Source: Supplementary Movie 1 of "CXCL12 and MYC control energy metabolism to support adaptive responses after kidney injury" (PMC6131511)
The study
The authors use a two-photon laser to destroy part of the pronephric duct (embryonic kidney tubule) in living zebrafish embryos, film what follows, and test which genes and metabolic pathways matter. Related tests use mice with kidney injury.

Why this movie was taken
It is part of the basic description of a single injury in a two-day-old embryo. The transgenic line is NaK-atp1a1a.4:mCherry, marking the pronephric duct, shown here in grey. One panel, confocal; according to the methods, movies are maximum Z-projections with stacks about every 3 min. Anterior (cranial) is left; duct cells at this age normally migrate collectively from posterior to anterior. Overlays: green arrows summarise direction and net displacement of tracked cells over the whole movie; thin lines are tracks coloured by time (blue early to white late). Blue balls appear to mark current positions of tracked cells (not explained in the text). The printed clock runs from 0 to about 4 h 2 min. Scale bar 10 µm.

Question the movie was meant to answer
How do the duct cells on either side of the ablated region behave over the hours after injury?

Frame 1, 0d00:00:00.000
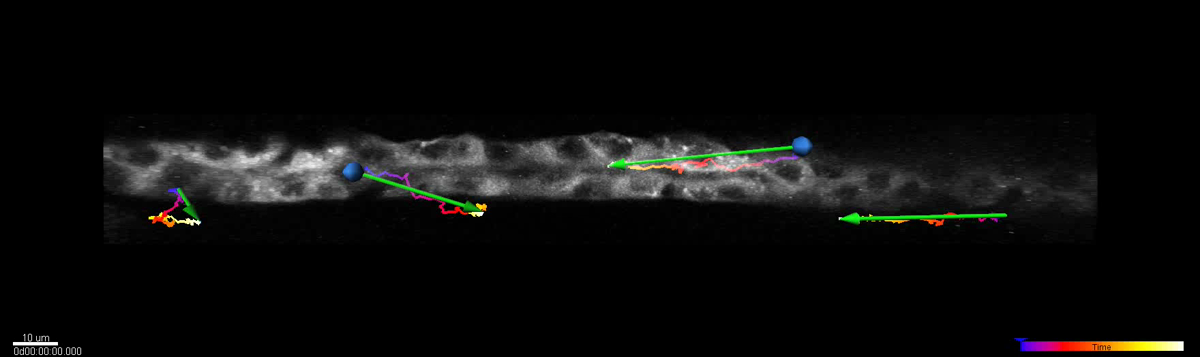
The pronephric duct is the tube that carries filtrate from the embryonic kidney toward the cloaca, built from a single layer of polarised epithelial cells around a lumen. In these cells Na⁺/K⁺-ATPase drives ion transport, and the atp1a1a.4 reporter marks them with mCherry. At two days the epithelium is also moving: duct cells normally migrate collectively toward the head while staying joined to one another, probably helped by fluid flow, as other zebrafish work suggests. Laser destruction of a segment tests how this joined, moving sheet responds to a break, and whether cells on the anterior side can reverse their usual direction to help close it.

At clock zero the duct is still continuous, about 15 µm wide, with closely packed cells on both walls and dark rounded areas that are probably nuclei. I see no open gap or rounded debris, so either the ablation has not yet happened or its damage has not yet cleared the labelled cells. The two marked cells sit about 100 µm apart, with labelled epithelium between them. The arrows already drawn summarise later movement: the anterior cell will travel backward and the posterior ones forward, so the injury presumably falls between them. None of that migration has occurred yet.

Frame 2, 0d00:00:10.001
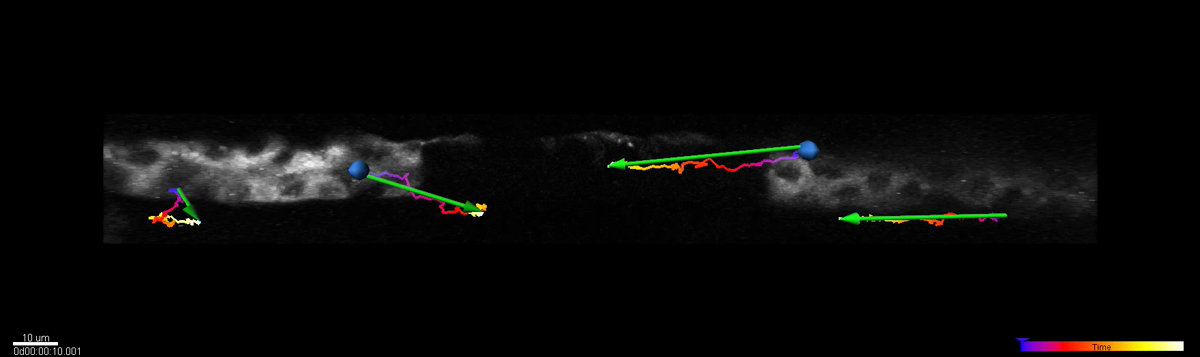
The laser has now destroyed the middle of the duct, leaving two separate epithelial stumps. Labelled cells that were continuous at clock zero are missing along roughly 75–80 µm, so the first frame was pre-injury. Such abrupt loss fits direct ablation, with ruptured membranes releasing mCherry, rather than slow cell death or cells pulling away. Bleaching probably adds to the darkness, and fluorescence alone cannot prove that every cell there is dead. Faint remnants along one wall may be debris or damaged, bleached cells.

The break is sharp: the anterior stump ends almost straight across, while a cell with a dark, probably nuclear, centre remains at the posterior edge. Both tracked cells survive beside the gap and have shifted only about 1 µm in the same direction, more like tissue drift than migration. The edge cells have lost neighbours and presumably tension and luminal flow, possible cues for repair, but no closure has begun.

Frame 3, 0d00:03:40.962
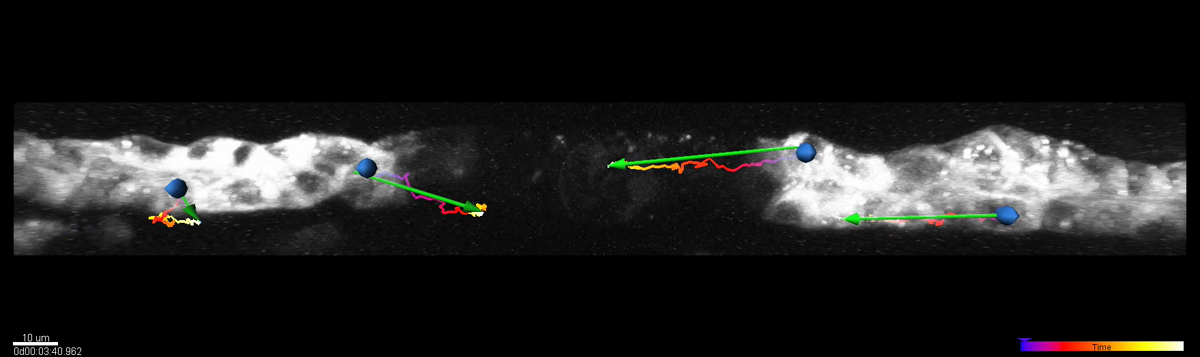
The two stumps are still separated and closure has not begun three and a half minutes after ablation. The cell near the anterior edge has shifted about 2 µm toward the gap and the posterior edge cell less than 1 µm, too little to call migration. The edge cells are probably still sensing the damage and have yet to reorganise actin and adhesions for crawling.

Acquisition seems to have switched to a deeper, projected stack, so the brighter, broader duct should not be read as mCherry induction or swelling. The intact epithelium now shows dark, probably nuclear, areas and bright puncta in the posterior stump, perhaps lysosomes, where mCherry resists degradation.

Dim tissue extends roughly 20 µm beyond the bright anterior stump, so the straight edge I described earlier may mark the limit of bleaching or damage rather than a clean end to the cells. Faint specks and a rounded outline within the gap are probably remnants of destroyed cells.

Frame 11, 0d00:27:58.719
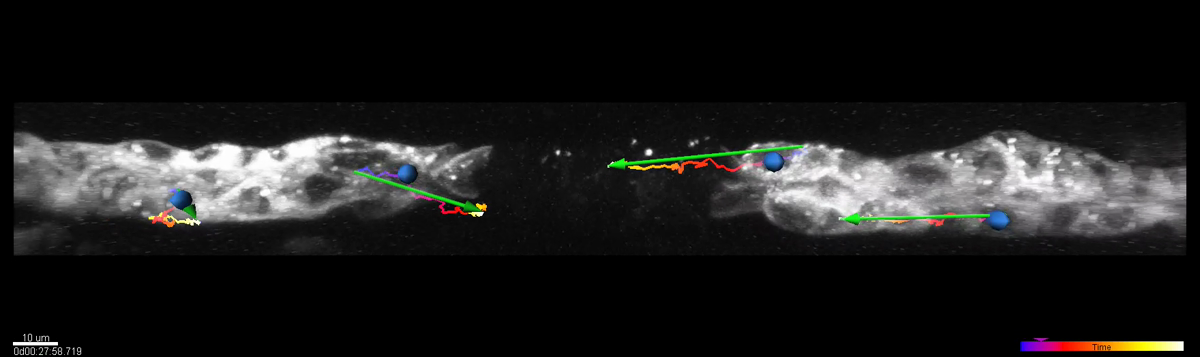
Both stumps have now started to close the break, with the edge cells leading. The anterior cell near the wound has reversed the usual headward direction, moving about 9 µm into the gap, mostly after 12 minutes. The posterior edge cell hardly moved until about 19 minutes, then advanced 6 µm at roughly 0.6 µm/min. Cells farther from the wound shifted only about 2 µm, so local crawling, not whole-tissue drift, fits best.

Protrusion came before cell-body movement on the anterior side: a thin curved process appeared by 7 minutes and lengthened within the dim tissue noted earlier, and is now a forked sheet. Some of that tissue may therefore be surviving cells, though spreading and recovery from bleaching look alike here. The posterior edge also sends out thin flaps. Actin-driven lamellipodia probably power both, perhaps triggered by lost contact or damage signals.

The labelled fronts are now about 50 µm apart, and bright specks, probably debris, remain between them.

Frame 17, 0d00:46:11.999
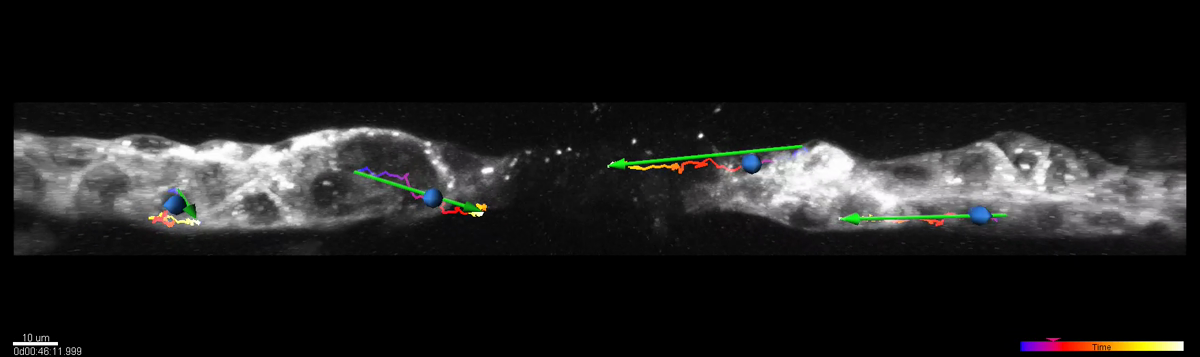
Movement now involves the whole posterior stump, not only its edge. The posterior edge cell advances another 5 µm, slower than its earlier burst. The tracked cell behind it barely moves until about 37 minutes, then gains about 3-4 µm. Labelled tissue from about 15 to 60 µm behind the edge sets off between roughly 34 and 46 minutes, with no clear order by depth. Tension passed quickly through cell junctions could do this, as could cells resuming their normal headward migration together; a slow relay from cell to cell fits less well. The far anterior cell makes no net progress toward the wound. The labelled fronts are now just under 40 µm apart.

The posterior stump also reorganises: a slit, possibly lumen, appears near 31 minutes and disappears as the cells become a bright, crowded mass. Compaction or overlap explains this better than new mCherry within minutes, though one bulging bright cell could be stressed.

In the anterior stump, the edge cell shifts across the duct before resuming its advance, while a dark compartment with a punctate rim balloons beside it and the stump widens from about 17 to 20 µm. This may be lumen distended by blocked filtrate, since debris plugs commonly dilate the tubule upstream of such injuries in other zebrafish work (PMC4092191), or a swollen or spreading cell; the marker cannot distinguish them.

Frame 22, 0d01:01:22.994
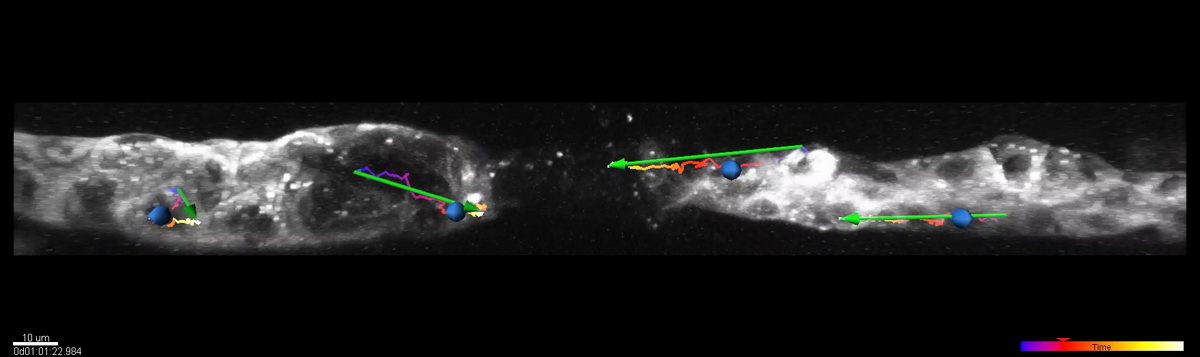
The anterior stump swells and pulls back its leading process even as its edge cell keeps advancing. Between about 46 and 55 minutes the thin sheet at its tip withdraws roughly 5 µm, leaving a string of bright specks in the gap, then recovers only about 2 µm. Meanwhile the edge cell gains about 5 µm in bursts separated by a pause, so the front becomes compact, as contraction of the lamella behind a weak attachment would produce. The stump widens from about 20 to 25 µm by 58 minutes as the dark compartment spreads headward to take in a second, formerly nucleus-sized dark area; dim texture then returns inside it. Fluid held back upstream of the break still fits, as do spreading cells.

The far anterior cell moves about 3 µm headward, probably continuing the normal migration, so reversal remains confined to cells near the wound.

The posterior stump closes more steadily. The tracked edge cell and follower each gain about 4 µm, and labelled tissue around both advances with no clear pause at the edge, so neither pulling by leaders nor pushing by followers stands out. A faint speckled fringe now reaches ahead, perhaps a thin lamella, and by the end a separate speckled body is emerging beside the debris there.

Bright puncta become more distinct in nearby anterior cells, possibly endosomes or lysosomes responding to damage. The bulging posterior cell is now a bright ring around a dark centre, perhaps stressed or vacuolated, with no clear death or extrusion.

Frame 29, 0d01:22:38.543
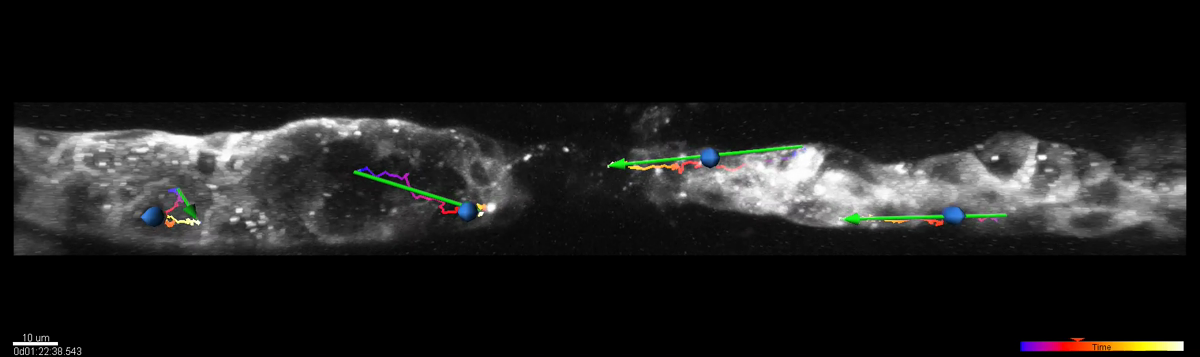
A mobile, speckled body leaves the wound while both ends keep closing the break. Beside the posterior tip it stretches from the debris into a sinuous shape by about 1 h 07 min, crosses the duct margin, and by about 1 h 20 min lies just outside as a separate oval. Changing shape, moving independently of the epithelium and carrying bright specks fits a phagocyte that has taken up mCherry-labelled debris; this is a guess, since nothing marks immune cells.

The anterior stump is probably still distended with fluid. After about 1 h 16 min, a further dark area opens on the headward side of the existing compartment, spreading over roughly 15-20 µm as the labelled tissue there thins and its puncta shift aside. Growth away from the wound favours lumen filled by blocked filtrate over a spreading edge cell. Thinned cells or a changed focal range remain possible, as does fusion of neighbouring spaces. The far anterior cell moves another 2 µm headward, by continued normal migration or displacement by swelling.

The anterior edge cell gains about 3 µm, mostly between 1 h 10 min and 1 h 16 min, before the new area opens widely; this expansion therefore cannot have started that step. The posterior edge track gains about 5 µm and its follower's about 2 µm, but labelled tissue around the edge cell moves less than its track, so a clear lead is uncertain. The bright ring-shaped cell loses its outline without visible extrusion, perhaps flattening back into the epithelium.

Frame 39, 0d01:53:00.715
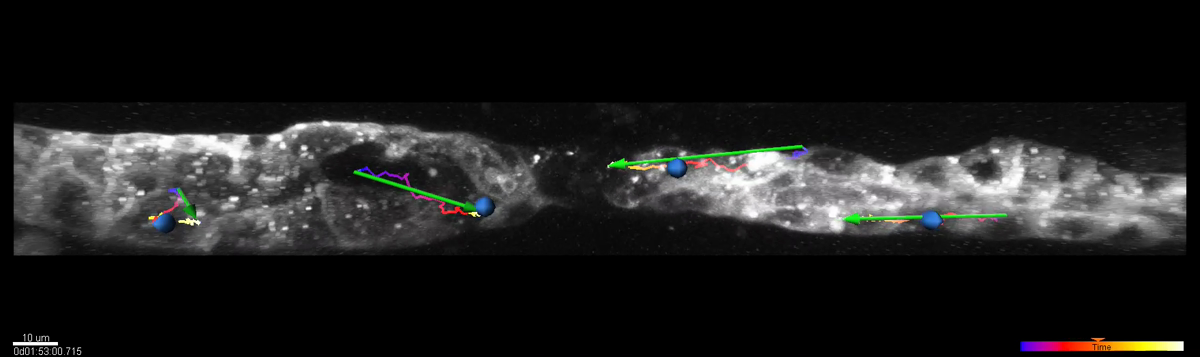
Both stumps still close the break, now with tissue farther back joining on the anterior side. Labelled tissue about 50 µm headward of the edge cell, which had been moving headward, now shifts about 2 µm toward the wound, so reversal is spreading back from the edge. The far anterior track also gains roughly 3 µm, but the tissue around it does not share that step and still edges headward, so reversal has probably not reached there.

The headward dark area fills with labelled tissue, and the remaining compartment narrows to a crescent beside a large, outlined cell. Fluid may have drained while cells bulged or spread inward; this weakens my case for sustained distension, and a focal shift remains possible.

The posterior edge cell gains about 7 µm and its follower 5 µm, mostly before 1 h 38 min, after which both tracks nearly stall. The anterior edge gains 3-4 µm and forms a tapered tip. The main labelled fronts are now roughly 12 µm apart, and the tapered tip is closer still. The speckled body outside the duct fades from view, perhaps by moving out of the imaged depth.

A bright posterior cell with a dark centre, possibly the earlier ring-shaped cell, persists until 1 h 47 min, then its rear draws forward, suggesting rearrangement rather than extrusion.

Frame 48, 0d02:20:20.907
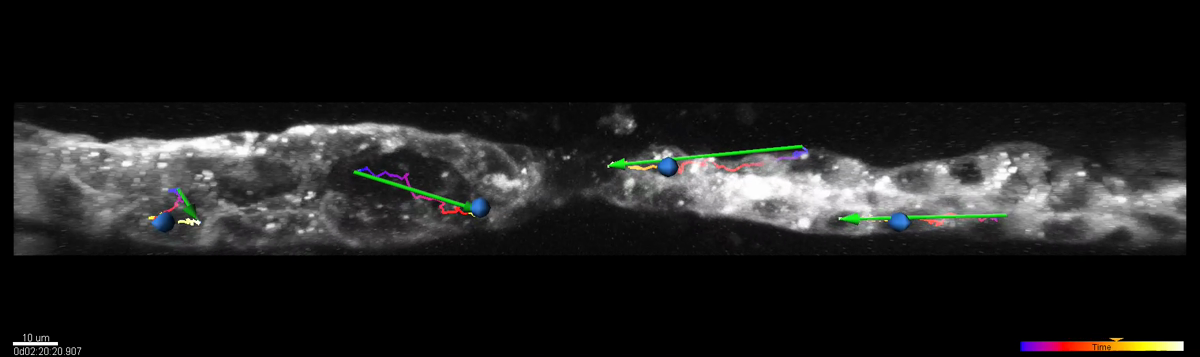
Thin processes from both stumps now reach across the last of the gap while the cell bodies behind them move less. The tapered anterior tip extends, and from about 2 h 14 min the posterior stump sends out a pointed process to meet it. The labelled fronts close from about 12 to 5 µm, with faint material between them; contact is still unproven. Actin-driven protrusion ahead of the cell body probably accounts for this.

The follower moves about 7 µm toward the wound, roughly 5 µm of it before 2 h 02 min, then slips slightly and creeps on. The marked posterior edge cell gains only about 2 µm, mostly late. The stretch between them shortens by a few micrometres, and the stump brightens along its core, as crowding or overlap would produce. Cells behind may be pressing forward actively, though the follower's tissue and the edge are too loosely measured to exclude pulling.

Both tracked anterior cells make no net progress. The anterior dark compartment loses its crisp crescent but persists.

By 2 h 02 min a speckled, rounded body appears just outside the duct beside the wound, then shifts and changes shape. It is possibly a phagocyte carrying mCherry-labelled debris, perhaps the one seen earlier returning; an expelled cell fragment is the alternative.

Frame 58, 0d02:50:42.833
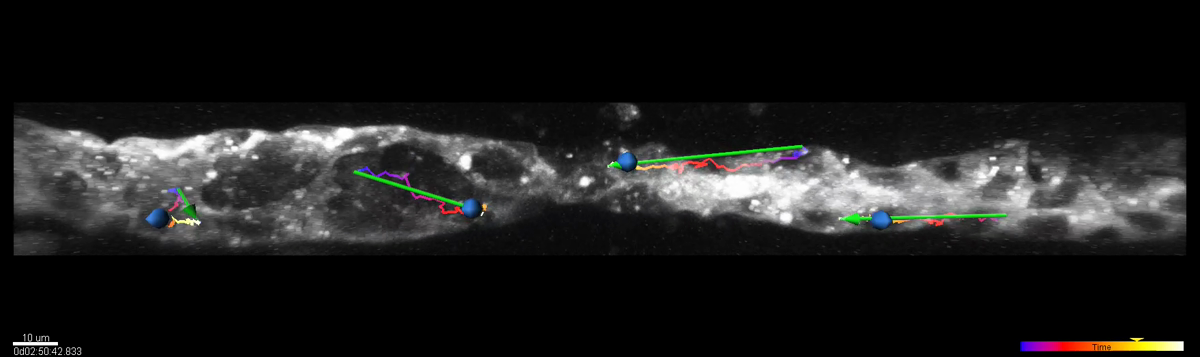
The two stumps now appear joined across the wound. The posterior edge cell advances about 9 µm, mostly after 2 h 29 min, and a bright granule in the leading tissue travels about as far, while the follower slips back slightly and then gains about 4 µm. The distance between them therefore reopens, relieving the earlier crowding.

Labelled material between the tips becomes distinct from about 2 h 29 min and by the end forms a narrow, speckled bridge. Overlapping lamellae probably make contact here, but a projection cannot prove junctions or a continuous lumen.

At the tip of the anterior stump an oval dark compartment, about 10-15 µm long, appears from about 2 h 26 min and is sharply outlined by about 2 h 41 min, between the bridge and the larger dark space. It may be a cell outlined by its labelled edge or a separate pocket of lumen. The headward dark area also enlarges again, so fluid may be refilling it.

Both tracked anterior cells shift 1-2 µm headward, but the tissue between them does not shift consistently, so this is not a movement of the whole stump; closure now comes mainly from the posterior side.

Well behind the wound, a dark cleft deepens between posterior cells from about 2 h 35 min, possibly as forward movement stretches the epithelium or cells rearrange.

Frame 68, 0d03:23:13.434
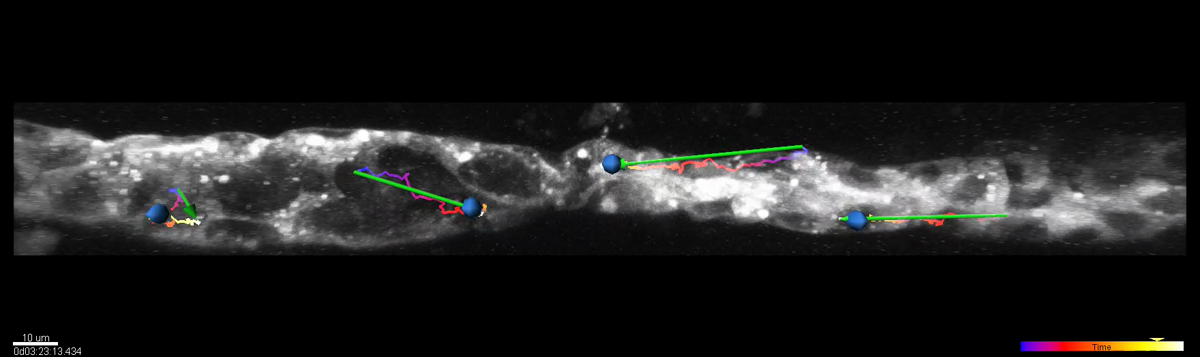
The posterior duct is now moving as a collective, pressing toward the wound and strengthening the bridge. The follower advances about 5 µm, half of it by 3 h 02 min, while the posterior edge cell makes a jittery net gain of 3-4 µm, mostly by about 3 h. Cells around the cleft farther back shift about 4-5 µm headward too. The cleft travels with them without clearly widening, which weakens my idea that stretch was opening it; a cell boundary or rearrangement fits better. Movement so far back probably reflects junctional coupling, perhaps combined with the duct's normal headward migration.

Labelled tissue at the junction becomes denser, with a rounded, bright-rimmed profile on its posterior side, suggesting that cell bodies are following the thin lamellae. Junctions and an open lumen remain unproven.

Both tracked anterior cells make almost no net progress, but their stump reorganises: the oval compartment at its tip persists and lengthens, and labelled partitions come to separate the larger spaces behind it. These may be spread cells or fluid-filled lumen.

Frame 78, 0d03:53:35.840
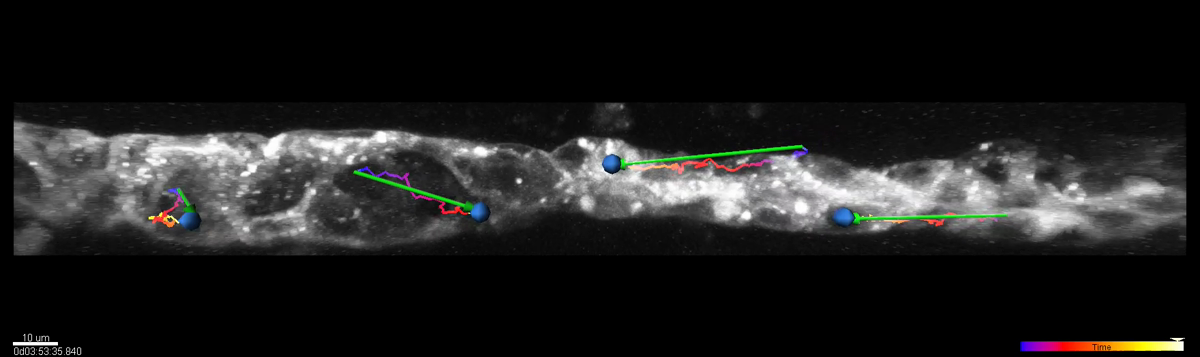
Closure is giving way to remodelling as both stumps draw in toward the join. The far anterior cell moves about 7 µm toward the wound, roughly 5 µm of it by 3 h 38 min, and labelled tissue around it follows by about 4 µm, while the anterior edge cell gains only 2 µm. More than half of this recovers ground lost to earlier headward movement, leaving the cell about 3 µm past its starting position along the duct. The anterior stretch therefore shortens, probably by active migration together with relaxation of a displaced epithelium. A dark area becomes visible around and headward of this cell from 3 h 38 min, while partitions nearer the wound shift; lumen, a spreading cell or a changed focal range could explain it.

The posterior stump keeps advancing at about its earlier pace: the follower gains 3 µm, its surrounding tissue 4 µm, and a bright granule at the join, on the opposite wall from the tracked edge cell, about 5 µm. The posterior edge track itself holds one position from about 3 h 20 min to 3 h 47 min, unlike any earlier stretch, so I would not read it as proof that contact stopped that cell, although tissue on its own wall also hardly moves. Uneven advance packs cells against the join, whose posterior side fills in. The join remains narrow, and a sealed, open tubule is still unproven.

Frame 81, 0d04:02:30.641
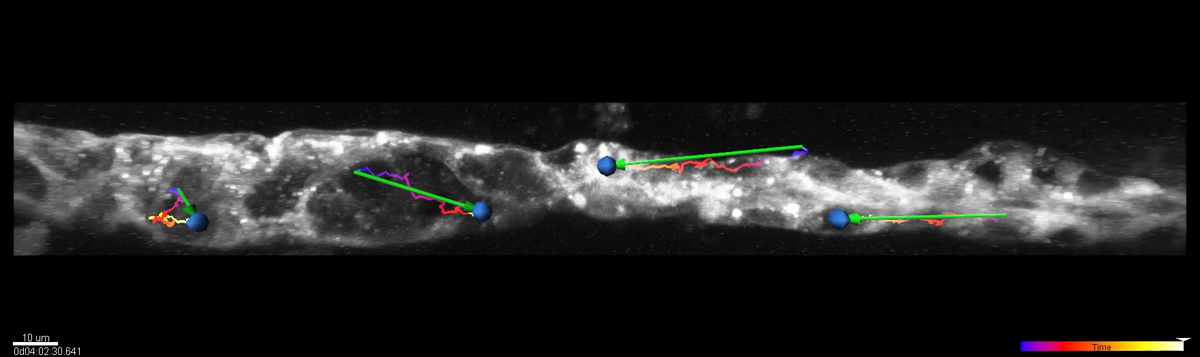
The epithelium has bridged the break and is now consolidating the join. Posterior tissue still creeps headward, about 1-2 µm in these nine minutes, as do both posterior tracked cells and a bright granule at the join; that is no slower than before, so contact is not visibly holding the stump back. The far anterior cell gains about 2 µm toward the wound, while the edge cell ahead of it barely moves. The narrow bridge persists, and labelled strands from both sides look denser where they meet from 3 h 59 min, probably through overlap and adhesion.

Over four hours the two sides close differently. The posterior edge cell and its follower travel about 44 and 37 µm along the duct, like a coupled group continuing its normal headward migration. The anterior edge cell reverses and moves about 28 µm, but the far cell only 5 µm, so the tissue between them lengthens by over 20 µm. Cell spreading probably contributes, possibly with fluid distension. The movie shows contact, not sealed junctions or restored flow.

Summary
The pronephric duct is a tube of joined, polarised epithelial cells that normally moves headward. By the second frame, 10 s later on the printed clock, the laser had removed about 75–80 µm of labelled duct, leaving two stumps. Little moved for several minutes. A process extended from the anterior edge by 7 min; the anterior edge cell then reversed toward the wound, mostly after 12 min, and the posterior edge cell advanced from about 19 min. The rest of the posterior stump set off nearly together at about 34–46 min and kept moving headward. The anterior leading process pulled back about 5 µm between 46 and 55 min while its stump swelled to about 25 µm wide around dark compartments, perhaps lumen distended upstream of the block or spread cells. Anterior advance largely stalled after 1 h 53 min. Thin processes from both sides nearly met by 2 h 20 min; a bridge became distinct from about 2 h 29 min, spanned the wound by 2 h 51 min, and thickened until 4 h 02 min. Existing cells moving and spreading can account for the bridging; I saw no clear division. Sealed junctions and restored flow were not shown.

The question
Cells on both sides move toward the injury and bridge it. Posterior cells continue headward together: the edge cell and follower travel about 44 and 37 µm. The anterior edge cell reverses and moves about 28 µm, whereas the far anterior cell first moves away, as normal migration would carry it, and ends only 5 µm closer, so reversal is strongest near the wound. The movie answers this clearly for the tracked cells, but partly for the epithelium: it shows one embryo, four tracks that jitter by about 1 µm per frame, and no uninjured control. Key frames are 0 h 28 min (both edges moving), 1 h 23 min (anterior reversal largely complete), 2 h 51 min (bridge) and 4 h 02 min (net displacement).

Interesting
1. Large dark compartments form and change in the anterior stump, which is upstream for filtrate. Blocked filtrate may distend the lumen, as debris plugs do upstream of laser injuries in other zebrafish work (PMC4092191), or cells may spread thinly around their unlabelled interiors. I am confident they change, unsure of their identity. Filtered fluorescent dextran with a membrane marker would distinguish these, and stopping filtration would test the role of pressure.

2. The anterior stump is drawn two ways. Tissue far from the wound moves roughly 5–10 µm headward for over two hours while the edge reverses, then turns toward the wound between about 2 h 20 min and 3 h, around the time the bridge forms. Contact may let tension pass through the join, or reversal may simply spread slowly. I am moderately confident in the pattern, less so in the cause. Cutting the bridge once formed, with a tension or actin reporter, would test this.

3. Speckled bodies appear beside the wound. One emerges from the debris at about 1 h 01 min, elongates and lies outside the duct by about 1 h 20 min; another, or the same one, is there from about 2 h 02 min, with labelled material still present at the end. They may be phagocytes carrying debris or expelled fragments. The first one's independent, shape-changing movement favours a phagocyte, but my confidence is low to moderate. Macrophage and neutrophil reporters would identify them, and macrophage depletion would show whether clearance affects bridging.

